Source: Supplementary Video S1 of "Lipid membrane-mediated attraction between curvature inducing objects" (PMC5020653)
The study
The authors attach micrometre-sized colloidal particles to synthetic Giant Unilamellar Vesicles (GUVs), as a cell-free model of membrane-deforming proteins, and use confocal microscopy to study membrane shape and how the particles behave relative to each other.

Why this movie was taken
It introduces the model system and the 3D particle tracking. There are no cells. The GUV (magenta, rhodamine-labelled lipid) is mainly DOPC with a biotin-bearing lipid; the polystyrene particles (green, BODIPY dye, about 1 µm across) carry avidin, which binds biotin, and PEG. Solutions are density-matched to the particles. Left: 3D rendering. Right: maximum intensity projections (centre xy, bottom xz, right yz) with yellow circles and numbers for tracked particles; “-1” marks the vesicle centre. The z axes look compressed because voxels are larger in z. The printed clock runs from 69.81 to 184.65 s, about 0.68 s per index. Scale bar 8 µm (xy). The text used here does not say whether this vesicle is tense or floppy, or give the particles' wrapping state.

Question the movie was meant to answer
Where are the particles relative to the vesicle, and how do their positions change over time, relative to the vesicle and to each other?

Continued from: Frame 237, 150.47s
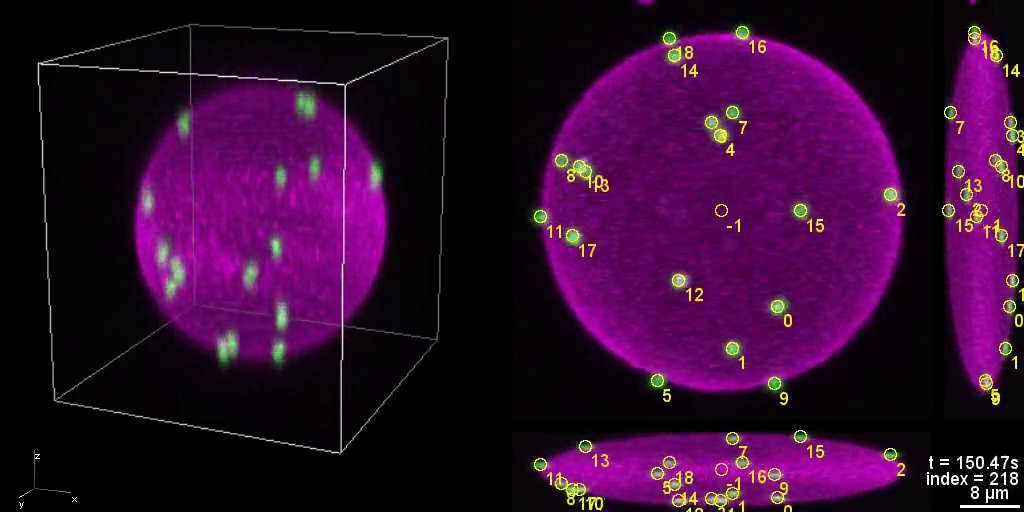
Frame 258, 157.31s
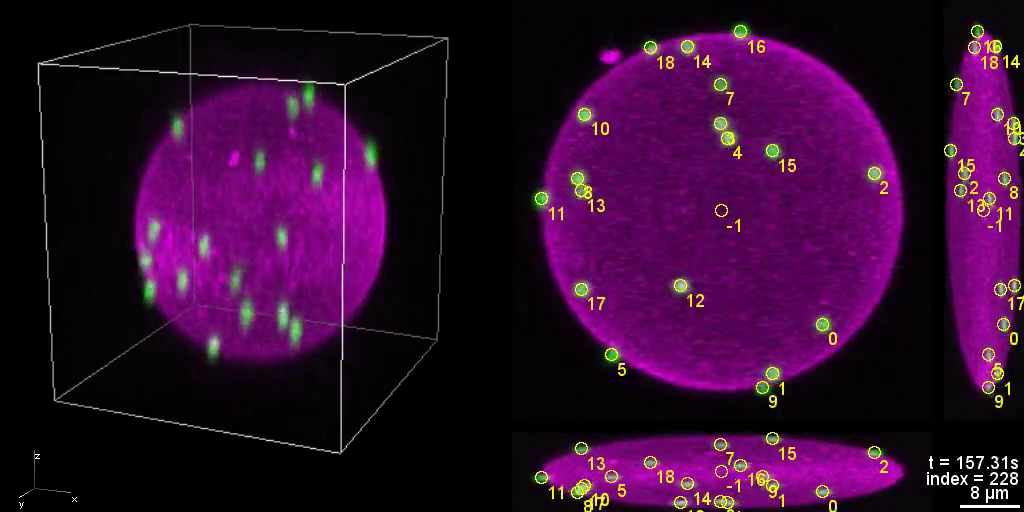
Beads 3 and 4 remain bound, while the weaker candidate pair 8/10 comes apart. The 3/4 axis swings about 60° counterclockwise by 152.5 s, falls back about 50°, swings forward again by 155.9 s, then returns almost to where it began. Its midpoint ends only about 1 µm away and its centres stay about 2.1–2.4 µm apart in xy, so the bond still resists separation but not rotation. Beads 8 and 10, about 4–6 µm apart in 3D at first, go opposite ways along the shell after 153.9 s to nearly 10 µm. Their earlier companionship therefore looks like chance or at most a weak, short-lived attraction.

Beads 1 and 9 genuinely converge, from roughly 15 to 6–7 µm in 3D, not yet a pair. Beads 8/13 overlap only in projection, and 15 nears 3/4 on the opposite face.

A bead-free lipid body, probably a small vesicle or aggregate, drifts outside near 18. All 18 tracked beads stay attached.

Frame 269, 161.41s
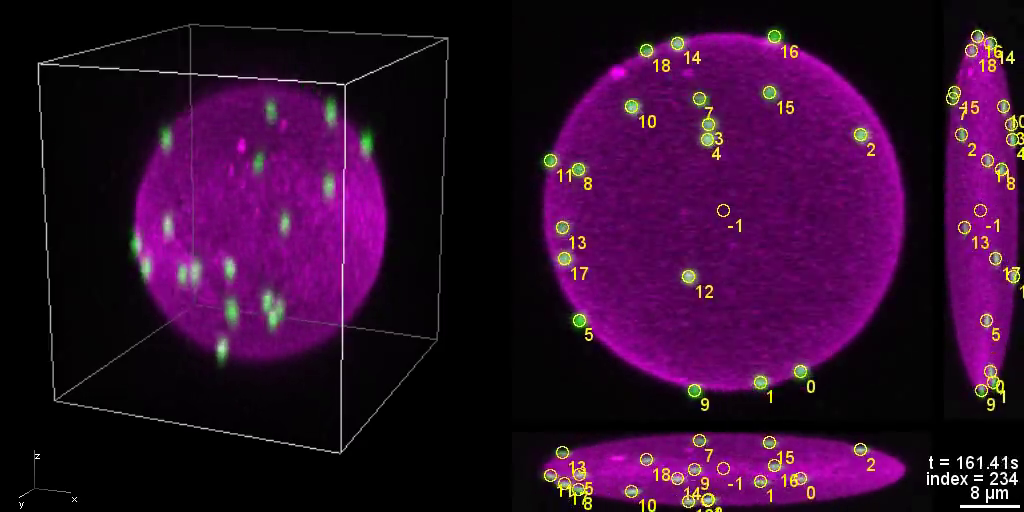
Beads 3 and 4 remain bound while their pair turns and drifts. The axis swings about 80° clockwise by 160.0 s, then returns by about 50°. The midpoint shifts only about 2 µm, and the centres stay about 2.0–2.2 µm apart in xy. This adds persistence but still cannot separate membrane-mediated attraction from an unseen link. Bead 7 closes on them in xy, but on the opposite face.

Beads 1 and 9 do not become a pair: 9 slides ahead, widening their 3D distance to roughly 12 µm. Bead 0 now approaches 1 to about 6 µm, still only an encounter. Beads 8/13 and 13/17 meet only in projection.

Beads 0, 1, 5, 9, 10, 11, 16 and 17 go clockwise, several near the equator, while 2, 7, 13 and 15, on one face, go counterclockwise. Rigid rotation could not produce this. A gentle shear along the fluid membrane could, but so could chance among independently diffusing beads over 4 s. All 18 beads stay on the round shell.

The bead-free lipid body reaches the vesicle's outline, but adhesion is unproven.

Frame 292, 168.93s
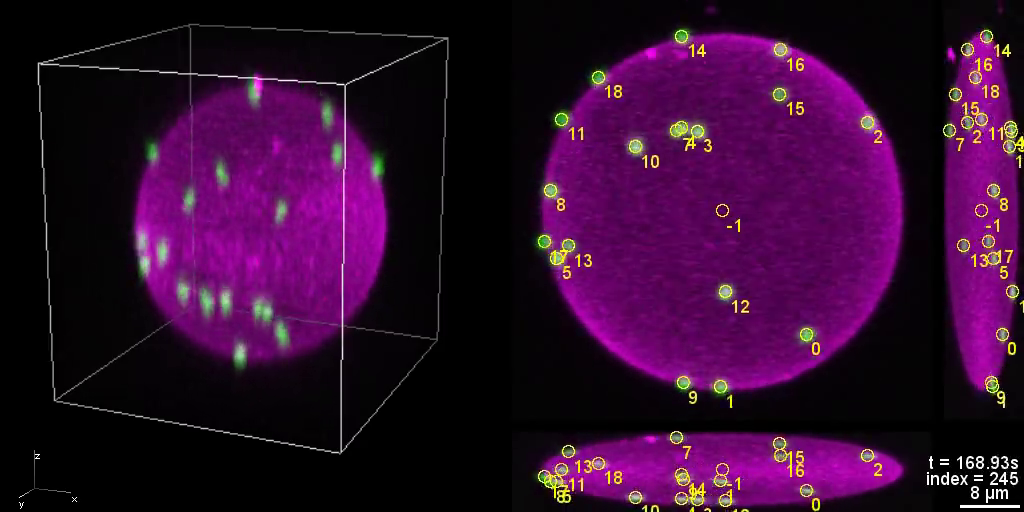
Beads 3 and 4 stay bound while turning, as before. The axis swings about 50° clockwise by 162.8 s, falls back by roughly 45° by 164.8 s, then advances to end about 100° clockwise. The pair ends only about 2.5 µm away, and its centres remain about 2.0–2.3 µm apart in xy. Bead 7 lies almost over 4, but on the opposite face. Bead 10 lies on the same face, at closest several micrometres from the pair, without being captured.

Beads 1 and 9 approach again, to about 5 µm in 3D, while 0 departs. Beads 5 and 17 also converge from about 10 to 4–5 µm, but 17 reverses only in the last step, so neither encounter yet shows binding. Bead 13 beside them is far away in z. Beads 11 and 18 advance toward each other along the shell, which rigid rotation cannot produce.

All 18 beads remain attached. What is probably the same lipid body now lies outside the vesicle in z, so its arrival at the outline was probably only projection.

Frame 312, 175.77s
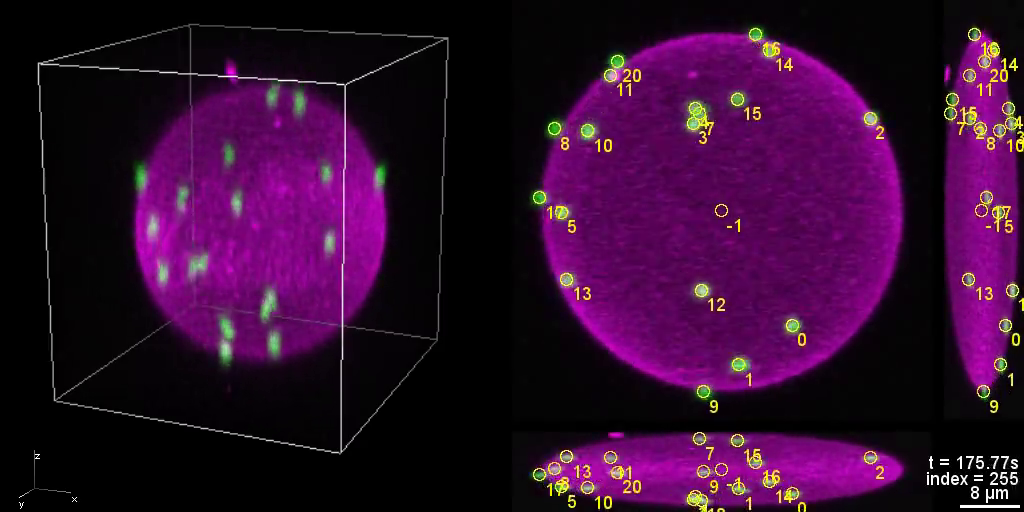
Beads 3 and 4 remain the only lasting pair, while two other pairs of beads come about as close as they are and part again. The 3/4 axis turns about 105° clockwise by 173.7 s, swings roughly 100° back by 175.1 s, then goes clockwise again. The pair ends about 2 µm away, with centres still about 1.9–2.4 µm apart in xy. Bead 7 makes an apparent triplet from the opposite face, and 10 moves away uncaptured.

Beads 1 and 9 approach to about 2–3 µm in 3D at 169.6 s, then part to roughly 12 µm. Beads 11 and 18, both protruding from the outline with no visible lipid coat, sit about 2.3–3 µm apart at 170.3–171.7 s. The two then become so hard to separate that label 18 is lost; label 20 appears beside 11 at 173.7 s, probably the same two beads with one renamed, and they are about 10 µm apart 2 s later, although still close in xy. Beads 5 and 17 meet at about 3.5–4 µm but end near 9 µm. Coming as close as 3 and 4 is therefore not enough to bind beads. Beads 14 and 16 cross only in projection.

Beads 5, 12 and 14 go clockwise while 13, 15 and 16 go counterclockwise, but 10 and 7 break any simple division by face, so this looks like independent wandering. All 18 beads remain attached.

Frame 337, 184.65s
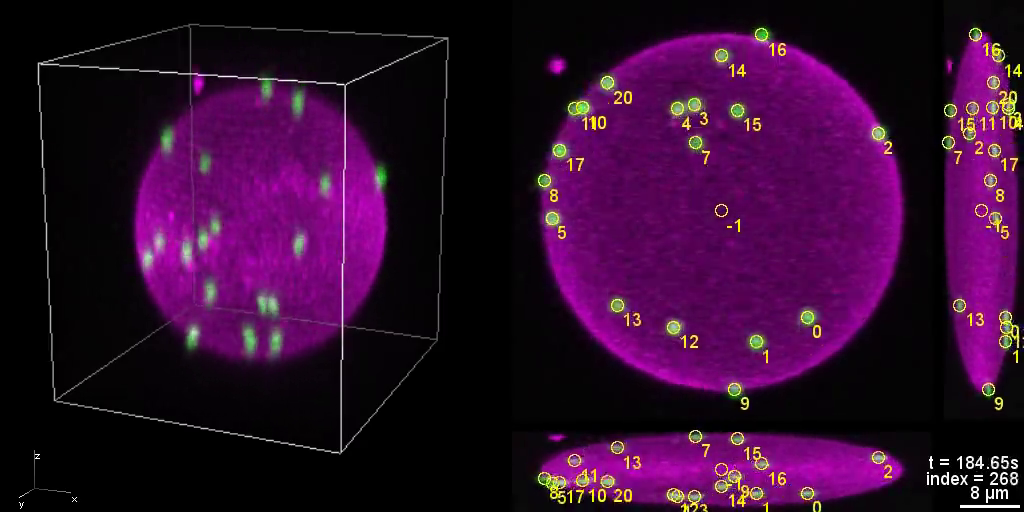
Beads 3 and 4 end the recording as its only lasting pair, jostled but never released. Their axis turns about 85° counterclockwise by 180.6 s, falls back roughly 110° by 182.6 s, then turns again to finish about 110° counterclockwise. Their midpoint ends less than 2 µm away, and their centres stay about 1.9–2.4 µm apart in xy.

Other real encounters fail to bind. Beads 7 and 15 come to about 3 µm near 177 s, then part to 7–8 µm; 0 and 1 close to roughly 3 µm, then part to about 7 µm; 8 and 17 meet at about 3–4 µm in 3D, then separate, whether passing or swapping labels. Beads 10/11 overlap only in projection, and 7 remains opposite the pair.

Attraction is therefore not general among attached beads at these distances. Perhaps only 3 and 4 deform the membrane enough to attract, or an unseen link joins them; their wrapping state, not visible here, would help decide.

Beads 9, 13 and 14 go counterclockwise while 2 and 17 go clockwise, so motion stays non-rigid. All 18 beads remain attached, while the lipid body drifts about 5 µm clear of the outline, confirming it was not bound.

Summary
This cell-free model couples avidin-coated beads to biotin lipids in a fluid bilayer. Adhesion should hold each bead at the membrane while its lipid anchors flow, leaving it free to move sideways. From 69.81 to 184.65 s, all 18 tracked beads stayed on the shell of a smooth, round vesicle about 48 µm across by the printed bar. Near 91 s the bead labelled 6 took over label 13 and an outline bead became 18; 18 later became 20, probably without any bead being gained or lost. Beads roamed by what looks like diffusion: their mean squared displacement grows in proportion to time, with a coefficient near 1 µm²/s by the bar. That is about twice the value for a free 1 µm bead in water, but beads also look about 1.7 µm wide against this bar, so lengths are probably overstated. Rigid rotation explains almost none of the motion, and drift shared by beads near the equator only around 5% of it.

Beads 3 and 4 stayed paired throughout. They crossed from near the equator onto one face by about 96 s, then jostled and turned there. Other close encounters, including 1/5, 8/10, 1/9 and 11/18, were temporary. Neither the formation of this pair nor wrapping of a bead was seen.

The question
The beads sit on the vesicle surface, on both faces and around the equator, and move along it without leaving. The projections answer this clearly, as at 69.81, 101.94, 135.44, 157.31 and 184.65 s. Beads that reach the outline protrude outward, their centres about 0.1–0.6 µm outside it with no visible lipid coat, which suggests they are adhered but not wrapped. Beads 3 and 4 never reach the outline, and the lipid signal over them is no stronger than over lone bead 12 on the same face, so their wrapping is undetermined.

Relative motion is mostly independent, with occasional weak shared drifts. The exception is 3/4, whose spacing, allowing for the vesicle's curvature, is about 2.3 µm by the bar (roughly 1.4 apparent bead widths) and varies by little more than the tracking error for 115 s. Several apparent neighbours lie on opposite faces, such as 7 and the pair at 135.44 s. The movie shows lasting association clearly but not why it occurs: membrane-mediated attraction and an unseen link both remain possible.

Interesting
First, only 3/4 remain paired, although 1/5, 1/9 and 11/18 approach to about the same spacing and then part. Perhaps both paired beads deform the membrane while the others do not, or a tether or contact joins them; the nearly fixed spacing fits a link well but does not exclude attraction. Persistence is very likely; the mechanism is uncertain. Single-plane imaging of wrapping, controlled adhesion and tension, and bead-pair tests without vesicles would help separate these explanations.

Second, beads sometimes sweep the same way for a few seconds near the equator, and these drifts reverse or break up. The shared part is small and its source is a guess; gentle flow around the vesicle or hydrodynamic coupling between beads could give it. Sealing the chamber and adding free tracer beads could test it, and recalibrating the bar against the bead size would show whether diffusion alone accounts for the speed.

Third, the outline stays smooth and round while beads move, suggesting a fairly tense vesicle, which would oppose wrapping. Confidence is low because maximum projections hide small undulations and local dimples. Fast equatorial fluctuation analysis or micropipette aspiration could measure tension, then osmotic deflation could test whether wrapping and pairing change.

